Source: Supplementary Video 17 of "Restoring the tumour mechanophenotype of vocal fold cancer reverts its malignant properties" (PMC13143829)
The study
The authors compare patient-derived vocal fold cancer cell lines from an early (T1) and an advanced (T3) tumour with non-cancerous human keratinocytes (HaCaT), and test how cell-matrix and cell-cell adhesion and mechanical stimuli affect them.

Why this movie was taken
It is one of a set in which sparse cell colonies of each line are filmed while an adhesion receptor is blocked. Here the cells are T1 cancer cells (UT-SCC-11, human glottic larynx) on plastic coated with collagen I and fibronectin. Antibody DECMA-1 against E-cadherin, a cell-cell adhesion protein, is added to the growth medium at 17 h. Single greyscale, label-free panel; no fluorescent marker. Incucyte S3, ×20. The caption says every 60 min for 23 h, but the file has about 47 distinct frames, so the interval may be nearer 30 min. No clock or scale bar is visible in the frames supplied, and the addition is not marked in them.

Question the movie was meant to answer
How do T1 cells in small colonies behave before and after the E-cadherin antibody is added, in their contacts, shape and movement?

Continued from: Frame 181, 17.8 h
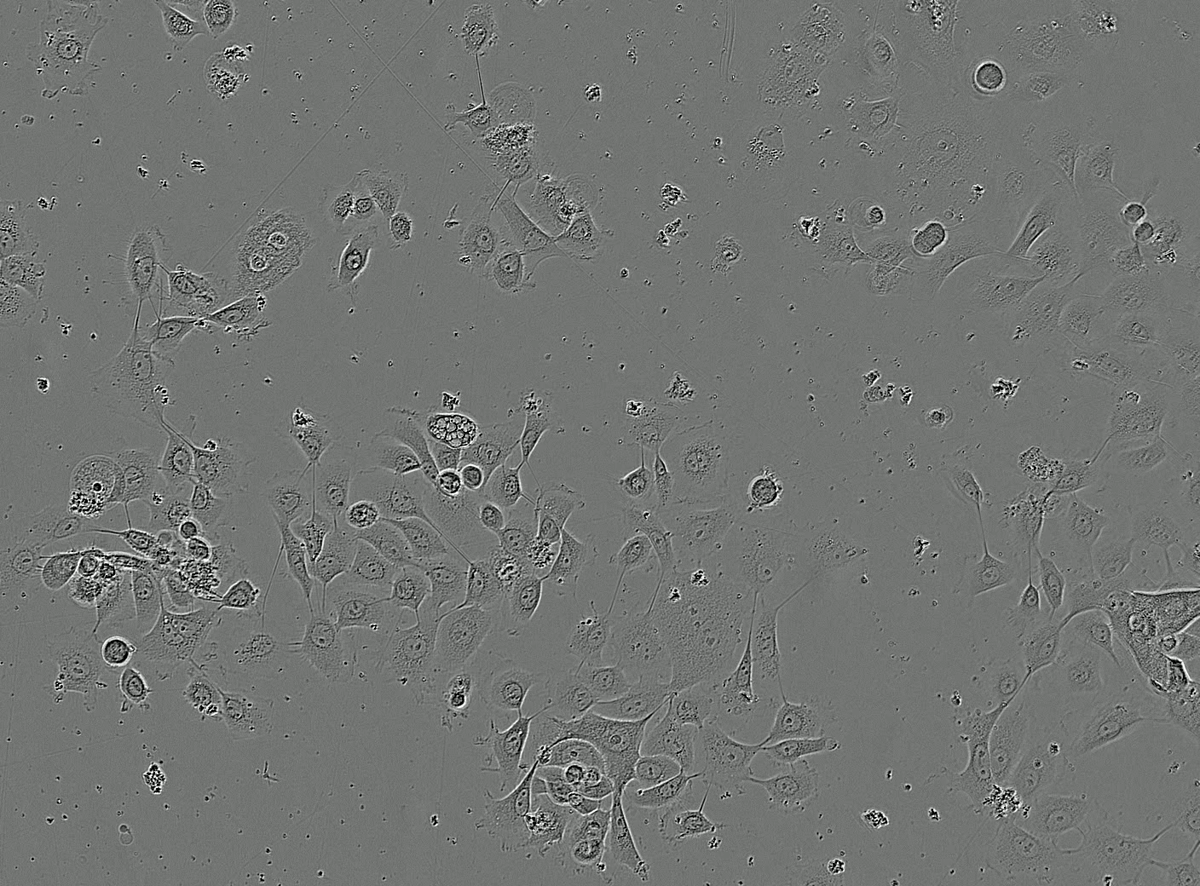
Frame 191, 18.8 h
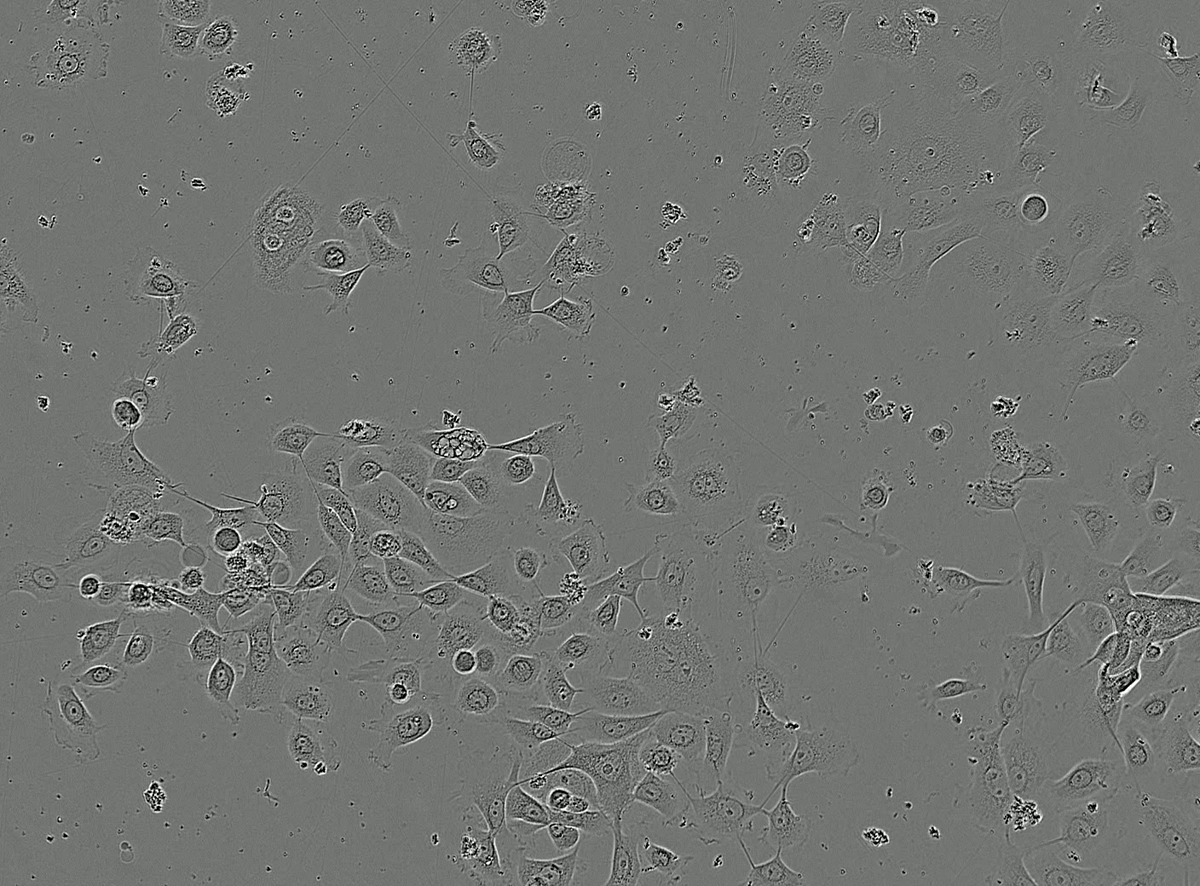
The T1 cells now break some contacts and rebuild others, so the loosening has become a dynamic exchange of neighbours rather than steady scattering. The former four-cell group opens into angular cells joined by narrow bridges, and its upper cell has come away, still tethered to the single cell above. The left colony's upper arm has drawn out into a chain of separate bodies, probably as contraction and crawling strain weak junctions.

Elsewhere cohesion partly returns. Cells along the central island's upper left have spread and closed several gaps, approaching the left colony's rim, and the triangular colony's stray neighbour again touches other cells. Residual or recycled E-cadherin, other adhesion molecules, or simple crowding could explain this; closer bodies need not mean strong junctions.

The two rounded cells beside the vacuolated cell have given way to flat cells, so matrix grip recovers or division is ending. A touching round pair within the lower central island may be new daughters. The compact nest persists.

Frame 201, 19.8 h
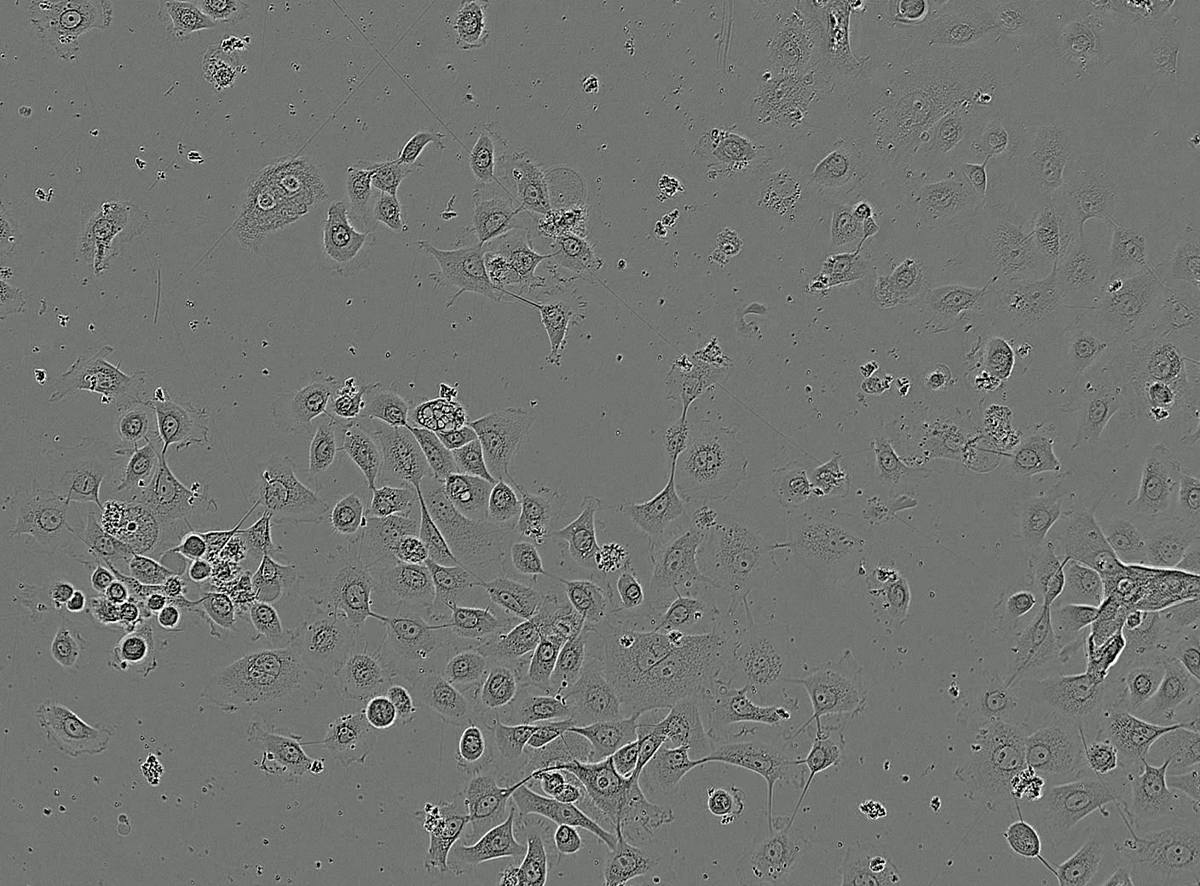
The T1 cells keep loosening within their islands, while a few re-form contacts. Along the central island's left and lower flank, neighbours have parted into separate, rounded-edged cells still fringed on the matrix, some joined only by fine tethers, and a broad binucleate cell now lies alone. Reduced junctional adhesion with retained integrin grip probably explains this pattern, so some gap closure noted at 18.8 h was temporary.

Separation is reversible elsewhere: the former four-cell group's upper cell has lost its tether to the single cell above and moved back against other cells, while another member trails on a long process. The compact nest persists.

In the left colony's lower part, a cluster of small rounded cells has appeared, more likely strong contraction, weakened grip or early death than synchronous mitosis. The lower central round pair has given way to flat cells, consistent with daughters spreading, while a ragged cell nearby appears to have rounded up.

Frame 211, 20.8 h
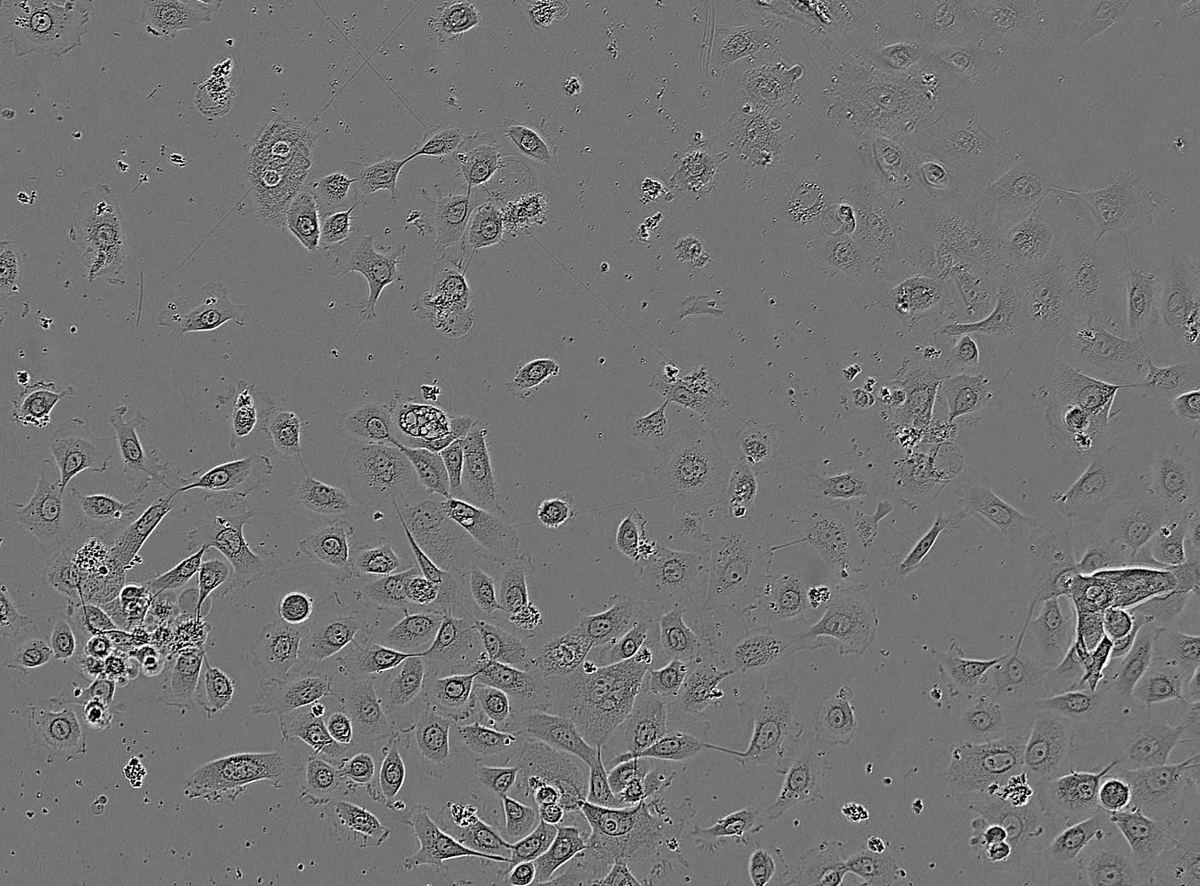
The T1 cells become more independent this hour, with junctions reduced to points and tethers while matrix grip lasts. On the central island's left flank, most neighbours now sit as separate flat cells with their own fringed lamellae, and the broad cell that stood alone at 19.8 h has probably crawled further out and lengthened. Weakened E-cadherin adhesion plus integrin-based crawling would explain this. Partners still change: the triangular colony and the former four-cell group now touch through a tapered bridge, and some triangular-colony cells lie against a very broad binucleate cell beside them. Long tethers right of the compact nest have mostly gone, and its members look less tightly packed, so its resistance may be partial.

The left colony's small rounded cells have mostly become granular, blebby bodies, favouring death over mitosis there. Elsewhere, the rounded pair at the central island's lower left has given way to flatter cells, from re-spreading or division, while a smooth, isolated ball nearby may be entering mitosis.

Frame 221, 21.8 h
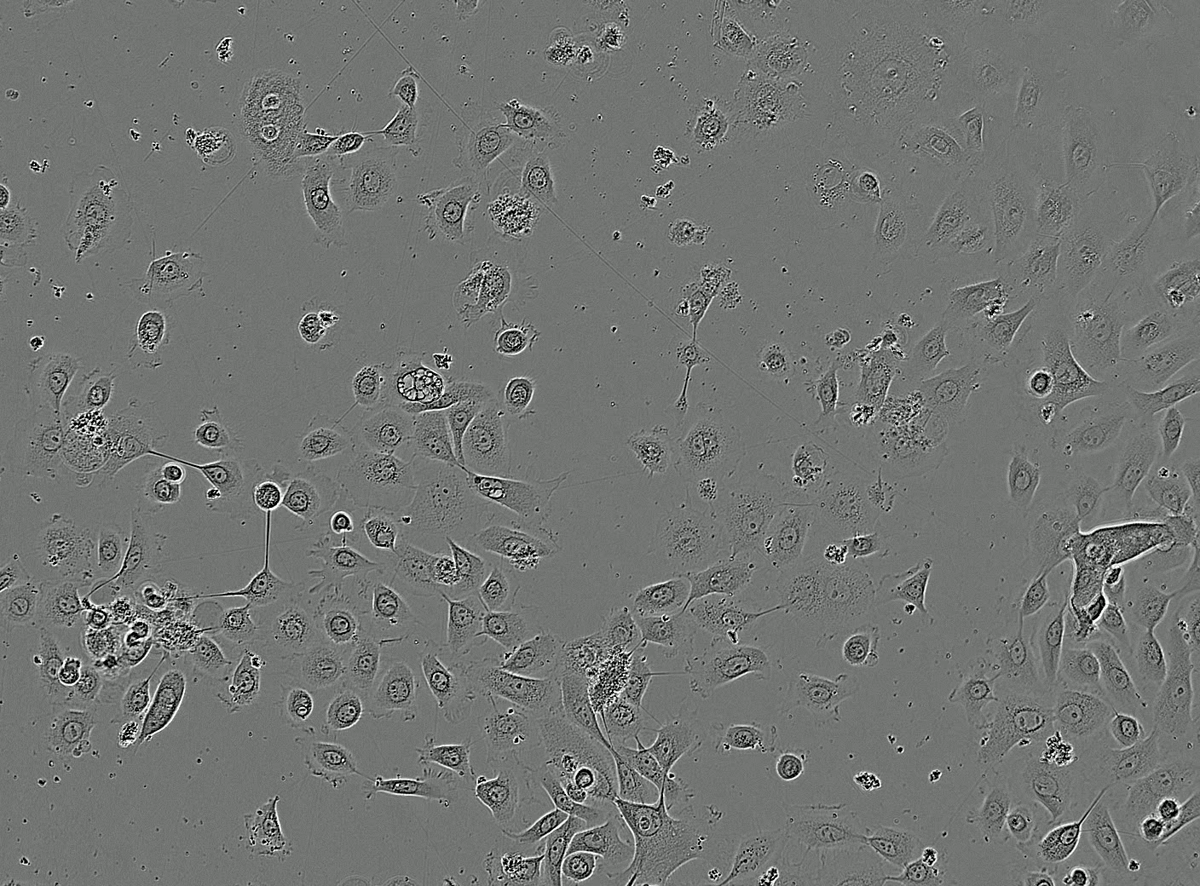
The T1 cells part further, stretching their remaining connections, so reduced cohesion now produces long-range tethering more than simple gaps. In the left colony, cells have drawn away from the granular mass: one trails a long process to it while a straight, taut strand links that cell to a rounded one, and another pair spans a similar gap. These strands are probably residual contacts or retraction fibres pulled thin by crawling and actomyosin tension. The former four-cell group has also broken up, leaving mostly separate cells around a granular body, whereas some triangular-colony cells still form a chain against the broad binucleate cell.

Most cells on the central island's left flank remain flat and fringed, which again argues for surviving matrix grip. The broad outlying cell has probably contracted into the thick oval now at the left colony's lower rim. The isolated ball's fate is unclear: it may have re-spread or become the tethered one, with no clear daughters. Just above the compact nest, a coarse granular clump now lies where the central island's broad binucleate cell was spread at 20.8 h. That cell has probably died, or collapsed beneath captured debris.

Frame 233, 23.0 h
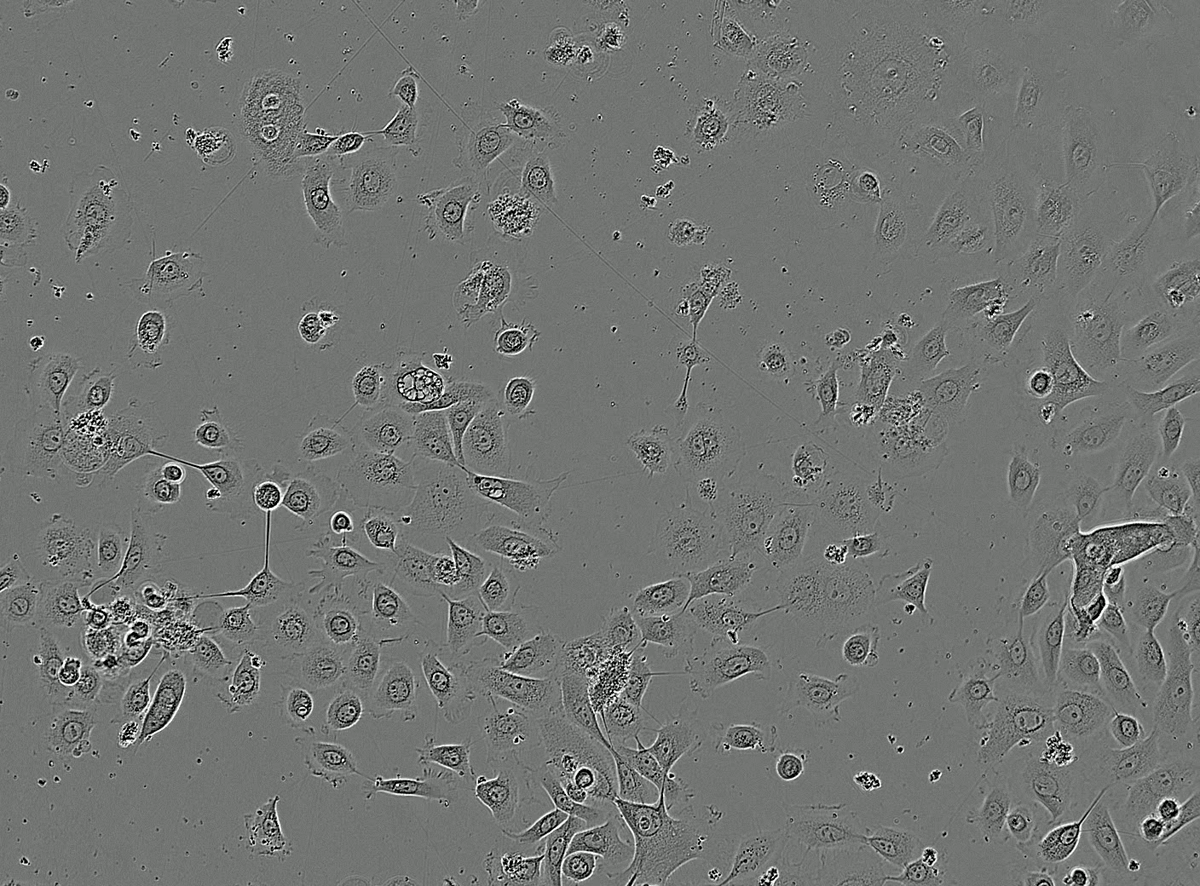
The T1 cells show no change over this interval: every tether, rounded cell and lamella fringe keeps its shape and position. Cells that contracted and re-spread within an hour all through the movie would not stop everywhere at once, so this is a held final image and says nothing about arrest, recovery or further loosening.

The movie holds 23 hourly images, and the last is simply shown for longer. If they are counted from 1 to 23 h, the labels run about an hour early here and the loosening at 15.9 h falls at the 17 h addition, which strengthens the DECMA-1 reading.

The last state seen is therefore partial dispersal. Many former neighbours sit as separate, fringed cells or hang together by thin tethers, while some groups still touch. T1 cohesion probably depends strongly on E-cadherin, with integrin grip on matrix largely sparing the spread cells. T1 colonies given an integrin antibody in a companion movie stayed joined to the end, so handling alone is unlikely to explain this; without a matched control antibody, cell death or material in the preparation could still have contributed.

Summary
T1 cells form islands whose shape probably reflects cell-cell adhesion, integrin grip on collagen and fibronectin, and actomyosin tension acting together. From 0 to 14.9 h they stayed epithelial. Interior cells kept continuous borders, while rim lamellae extended and retracted, and cells repeatedly contracted and re-spread without leaving their neighbours. Many divided, as at 3.0, 6.9, 8.9 and 13.9 h, with daughters flattening back into the group. A few died, including one inside an island at 12.9 to 13.9 h whose neighbours closed around it. From about 8 h neighbouring islands met and fused.

Between the 14.9 and 15.9 h images this cohesion failed across the field. Borders opened into gaps, and cells narrowed or became angular, holding on by points and tethers. By 17.8 h the islands were loose networks. Up to 21.8 h, cells exchanged partners, briefly regained contacts and then parted further, most still flat and fringed. Tension probably pulled weakened junctions apart while matrix adhesion largely survived. The 23.0 h frame is a held image.

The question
The movie answers this well for behaviour. Before the change (0.0, 5.0 and 13.9 h), T1 cells are broad and polygonal, share continuous borders, and move mainly as cohesive groups with active edges. Afterwards (15.9, 17.8 and 21.8 h; 23.0 h repeats the last state), contacts shrink to points and tethers, cells become elongated or separately rounded-edged, and they appear to move more independently, with partial dispersal rather than complete scattering.

The cause is most likely DECMA-1, which binds the fifth extracellular domain of E-cadherin and is used to block cell-cell contact in mouse stem cells (PMC5294416). The 15.9 h image is the seventeenth of 23 hourly images, matching the 17 h addition. T1 colonies given integrin antibodies at the same step stayed polygonal and joined, so handling alone does not explain the loosening. With DECMA-1, T3 colonies also opened, but less, and HaCaT cells, already loosely packed, changed least by eye. Still missing are a matched control antibody, an E-cadherin signal and tracked speeds. The gap at the addition may also exceed an hour, so the onset cannot be timed.

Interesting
1. Some groups resist dispersal: the compact nest at the central island's base, until it loosened from 20.8 h, and a dense patch in the lower-right colony, still present at 23.0 h. Other cadherins, desmosomes, poor antibody access or, in the dense patch, accumulated debris could explain this. I am moderately sure of the persistence and unsure of the cause. Test by staining bound DECMA-1, P-cadherin and desmoplakin.

2. Granular clumps rise several-fold at 15.9 h, even on bare substrate. The same step appears in the HaCaT and T3 DECMA-1 movies but not in the T1 integrin-antibody movie, so many clumps probably came with the antibody preparation. Some cell death is nonetheless likely, as in the left colony's small rounded cells, which became blebby by 20.8 h. I am sure of the rise, and fairly sure that it does not measure death. Test by imaging the antibody in cell-free medium, and with a caspase reporter and matched IgG.

3. One heavily vacuolated cell appears to persist from 0.0 to 23.0 h, still touching neighbours at the end. It could reflect macropinocytosis, blocked endosome traffic or engulfed material. I am fairly sure it is the same cell. Test with dextran uptake and LAMP1 labelling.

